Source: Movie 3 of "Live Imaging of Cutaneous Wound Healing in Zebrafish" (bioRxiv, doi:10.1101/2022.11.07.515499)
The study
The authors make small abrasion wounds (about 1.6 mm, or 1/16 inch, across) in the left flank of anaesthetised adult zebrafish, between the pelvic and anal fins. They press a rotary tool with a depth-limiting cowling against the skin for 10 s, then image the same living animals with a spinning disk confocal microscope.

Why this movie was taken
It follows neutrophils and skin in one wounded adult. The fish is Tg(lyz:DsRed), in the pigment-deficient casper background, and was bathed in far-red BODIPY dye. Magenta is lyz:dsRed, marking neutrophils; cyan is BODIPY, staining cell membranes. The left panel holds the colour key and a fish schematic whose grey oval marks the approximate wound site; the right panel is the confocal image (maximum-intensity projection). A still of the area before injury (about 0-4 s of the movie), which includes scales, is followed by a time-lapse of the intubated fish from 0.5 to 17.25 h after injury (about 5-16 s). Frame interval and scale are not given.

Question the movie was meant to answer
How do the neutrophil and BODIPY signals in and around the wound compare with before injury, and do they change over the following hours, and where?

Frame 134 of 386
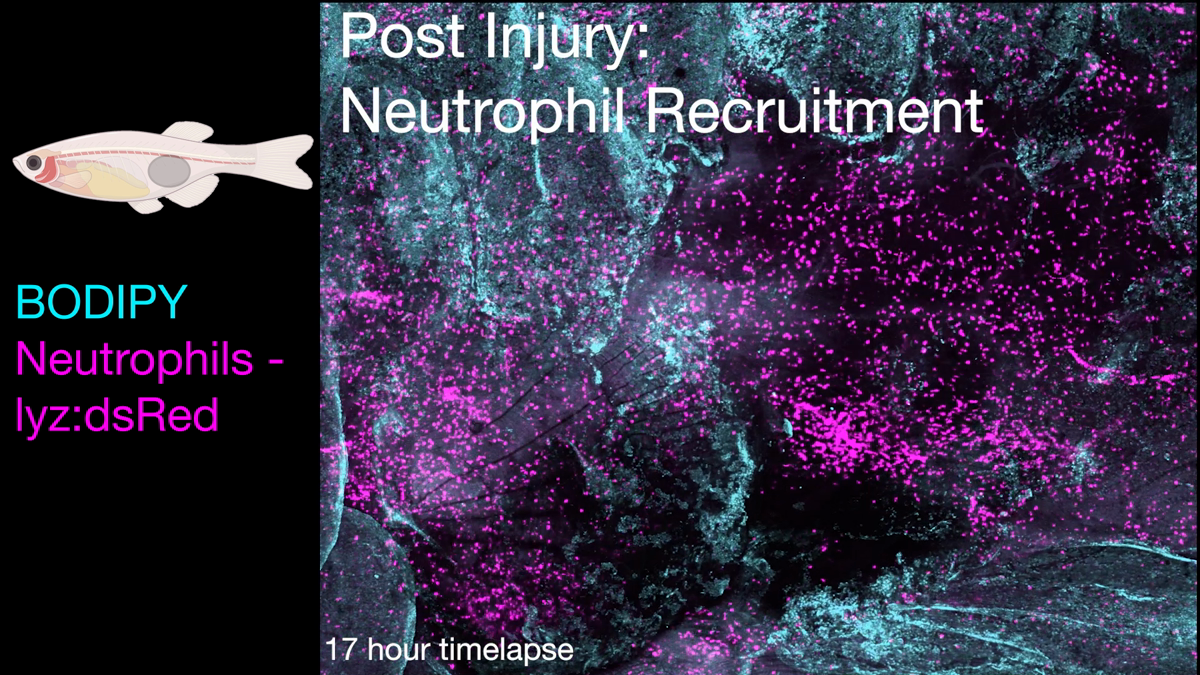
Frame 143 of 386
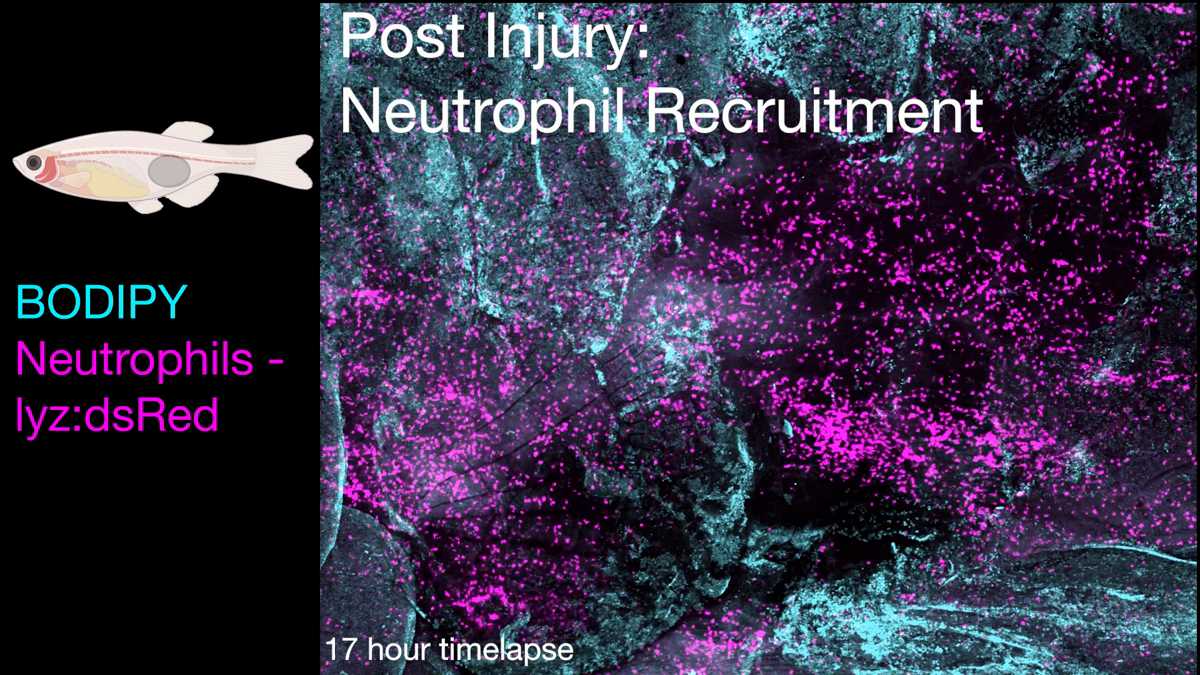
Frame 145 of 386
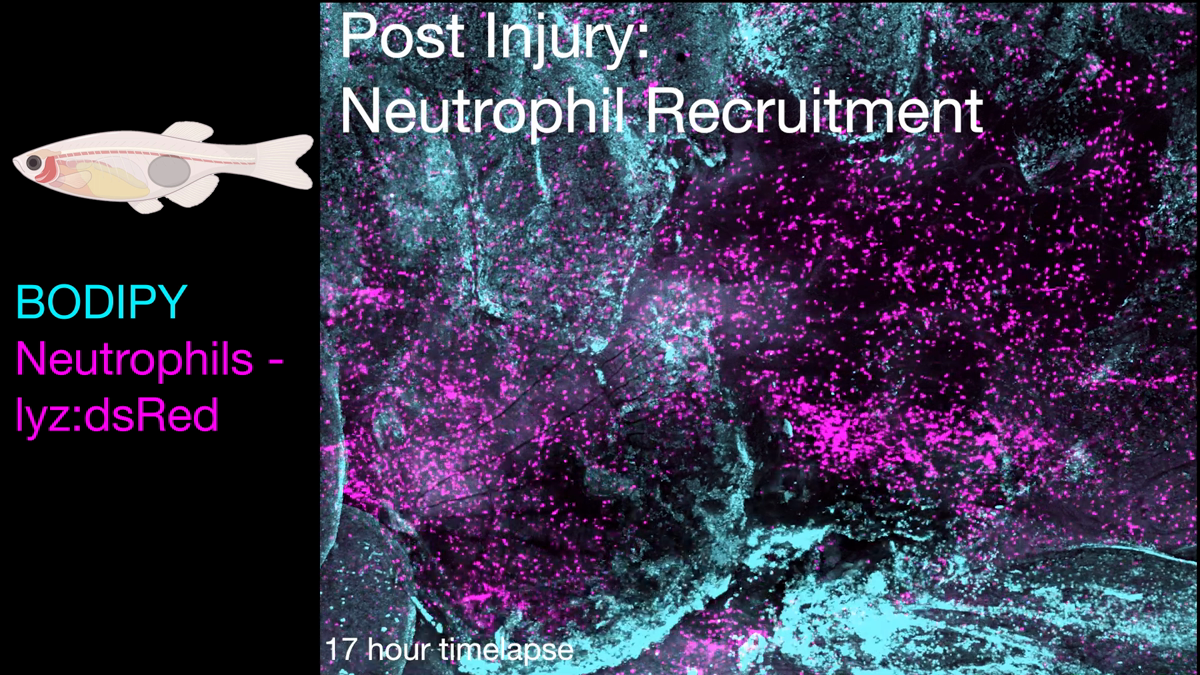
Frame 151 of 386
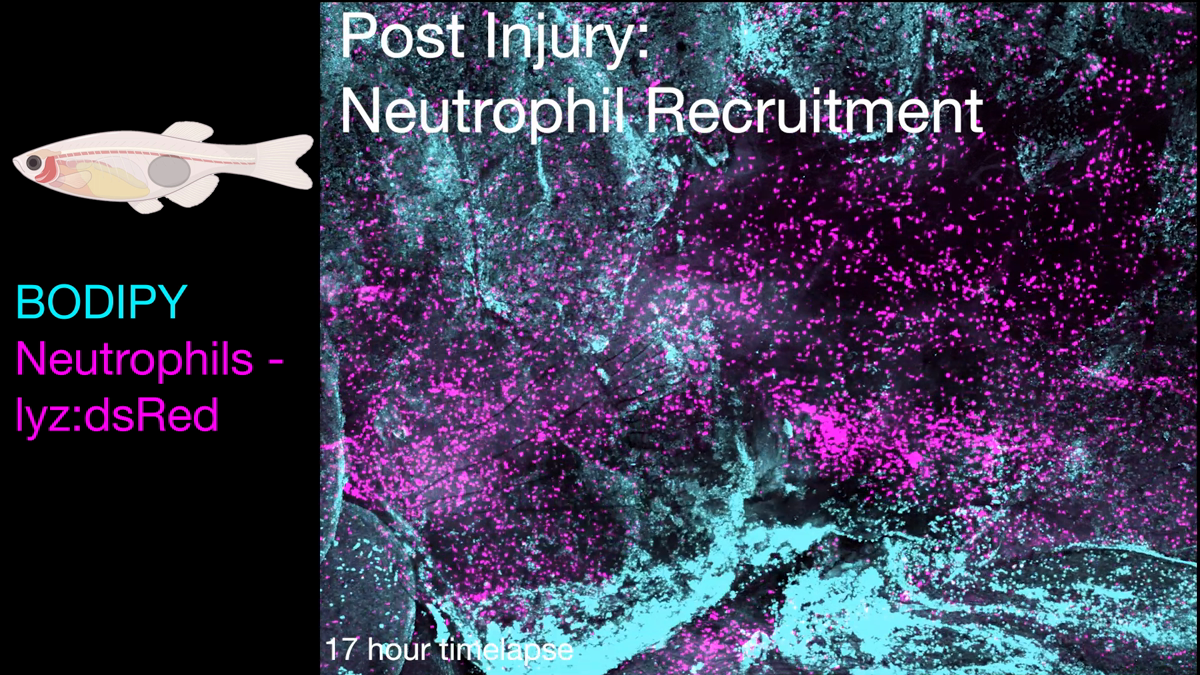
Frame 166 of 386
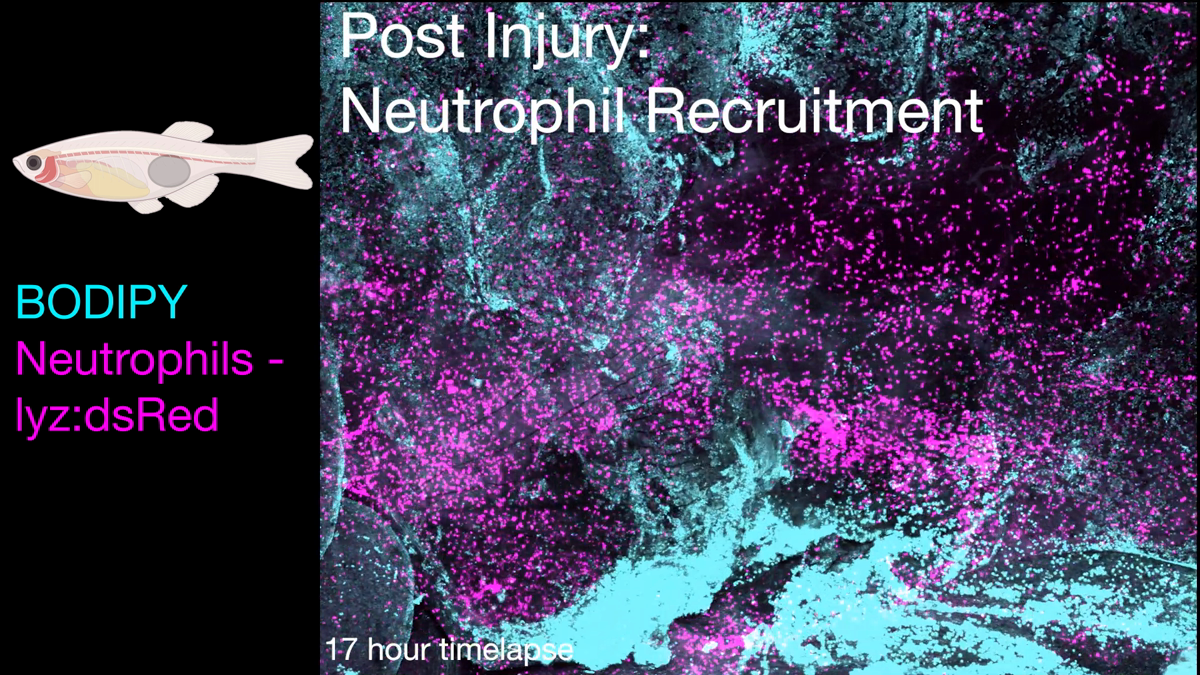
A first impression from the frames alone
The main neutrophil focus relocates late, to an arch around a retained BODIPY-bright fragment. Seen: the early core is dense until about frame 236, then thins. Neutrophils thicken headward of it from about frame 221 and form an arch by frame 298 that lasts to the end, while total neutrophil signal stays almost level. The fragment was already there at frame 134, many hours before the arch formed. Established: neutrophil clusters can form and dissolve, and can amplify themselves through LTB4. Inference: the fragment becomes attractive late, perhaps as retained tissue dies or is colonised by microbes, or cells leaving the core relay a new signal. A delayed second focus around old debris is not explained by a single decaying wound cue.

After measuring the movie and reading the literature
Neutrophils stall into an arch on wound bed
In one wounded adult zebrafish, neutrophils build up steadily from the first hours into a dense arch on the wound bed while cells all over that bed stop moving, which looks less like a crowd moving late to a new target than like cells arriving from the start and no longer leaving.

First, what is missing. This is one fish; no other movie has a neutrophil marker; cells could not be followed singly from core to arch; and one test went against a simple retention story, as described below.

An abrasion in adult zebrafish skin draws in many neutrophils. The first reader saw their main focus leave an early core and reappear late as an arch around a stained fragment. I dropped duplicated frames, set aside the crossfade before about frame 134, and measured neutrophil area with a threshold that BODIPY cyan does not reach.

The end points hold. The core peaks near frame 212 and falls by nearly half by frame 298. The arch ends as the densest place in the field. The story between them does not hold. The arch grows from the first usable frames at a near-constant rate, with no onset at frame 221, and its left and top limbs show by frame 180. No band of cells crosses the gap, and core loss covers at most a third of the later arch gain. Other BODIPY-bright tissue stays poor in neutrophils. Late attraction by the fragment is not supported.

What changes late is departure. In the arch, newly lit area per imaging step does not rise and later falls from about 5% to 1%, while the share of signal lost per step drops from 0.39 to 0.02. At the margins it stays near 0.2. Late signal is persistent in 73 of 73 testable bed tiles and 8 of 49 margin tiles. Single spots in bare bed agree: 32% in place early, 89% late, chance 4-8%. Persistence appears dorsally near frame 162 and ventrally near frame 252. Fixed debris and image shift do not explain it.

Arrest is not enough. Among bed tiles persistence does not predict gain (rho -0.16, n=79), 26 of 64 bed tiles outside the ring rise against 18 of 20 within it, and arch growth began before local arrest. My inference is that local supply sets the place from early on and falling loss lets that focus last. Clearing BODIPY haze may exaggerate the rise. Why cells stop is untested: swarm arrest or a fading stimulus, hypoxia, mounting pressure or cell death.

The source paper reports influx, a peak by 1 dpi and decline, with whole-wound intensity only. Larval wounds already show clusters that dissolve while others persist, so the arch is a new case of a known kind. What remains new is the ordered arrest across an adult wound bed, in one animal. Raw stacks from several fish, a death dye and photoconversion of arch cells would test it.

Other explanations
1. Ordinary self-limited swarming at damaged tissue sets the ring: about 45%, overlaps the best reading. For: clustered masses around a remnant, arrest. Against: arrest is just as strong in sparse bed without clusters (55 of 55 testable tiles).
2. The fragment becomes attractive late (first reader): about 10%. Against: no change of slope near f221, limbs by f180, no rise in gain, other early BODIPY-bright places are neutrophil-poor (top-decile tiles outside ring 5% against field mean 10.5%). For: the ring does enclose the fragment, and some fragment-specific change cannot be seen with BODIPY.
3. Cells relocate from core to arch: about 10%. Against: mass balance, stationary bands; a minority flow is not excluded.
4. Cells present early but hidden by depth or haze: about 10% as main cause. For: haze falls, spot counts rise less than area. Against: edge sharpness is flat (37 to 38), counts saturate with crowding. Needs raw stacks.
5. Cause of arrest is mounting pressure, hypoxia or death of wound-bed cells: about 40% for the arrest component, untested. Death of the fish is unlikely because margins remain motile.
6. Seam, repeated frames, drift or fixed debris: about 3%. Best shifts are about 0 px; only 8% of the late persistent pixels in bare bed were lit at f142, the chance level there.

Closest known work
Nearest: PMC8298094 (opened at passages): larval zebrafish tail wounds; clusters that form, dissipate and re-form (14% of larvae) or persist (50%), starting from 40 min and lasting about 2.2 h. Same: several foci, some dissolve, some persist. Left as new: an adult flank wound, an arch still growing slowly past 14 h, and loss of motility across a whole wound bed including sparse cells.
PMC9038224 (review, opened at passages): GRK2-dependent arrest in mouse swarms; neutrophils slow and stop when a diffuse stimulus fades; redirection from aggregates to new death sites. Same: arrest. Differs: mouse, no spatial order over a wound.
PMC7372224 (opened at passages): abrupt slowing on contact with necrotic tissue or activated neutrophils in larvae. Differs: minutes, one cluster.
PMC6684839 (opened at passages) retention by Cxcl12/Cxcr4, and PMC6856356 (opened at passages) clustering against dispersal: larval, no arch.
PMC13322528 (opened at passages): adult zebrafish skin wound, neutrophils up at 2 dpw, no live motility in the passages read. PMC10777075 (opened at passages): late crowding in vitro. PMC5927524 (opened at passages): adult re-epithelialization, nothing on neutrophil foci. PMC13245898 (adult heart explant motility): not opened.

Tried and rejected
Late onset at f221: rejected by steady slope. Core as sole source: rejected by mass balance. Bright debris as sufficient attractant: rejected field-wide. Jitter as cause of low early persistence: rejected by shift-corrected correlation. Fixed debris as cause of late persistence: rejected. Arrest as a sufficient cause of density gain: rejected, as persistence does not predict gain among bed tiles and 38 of 64 non-ring bed tiles do not rise. Spot counts as density in crowds: set aside because they saturate. Single-cell tracking core to arch: not run. Movie 2 as replicate: not usable.

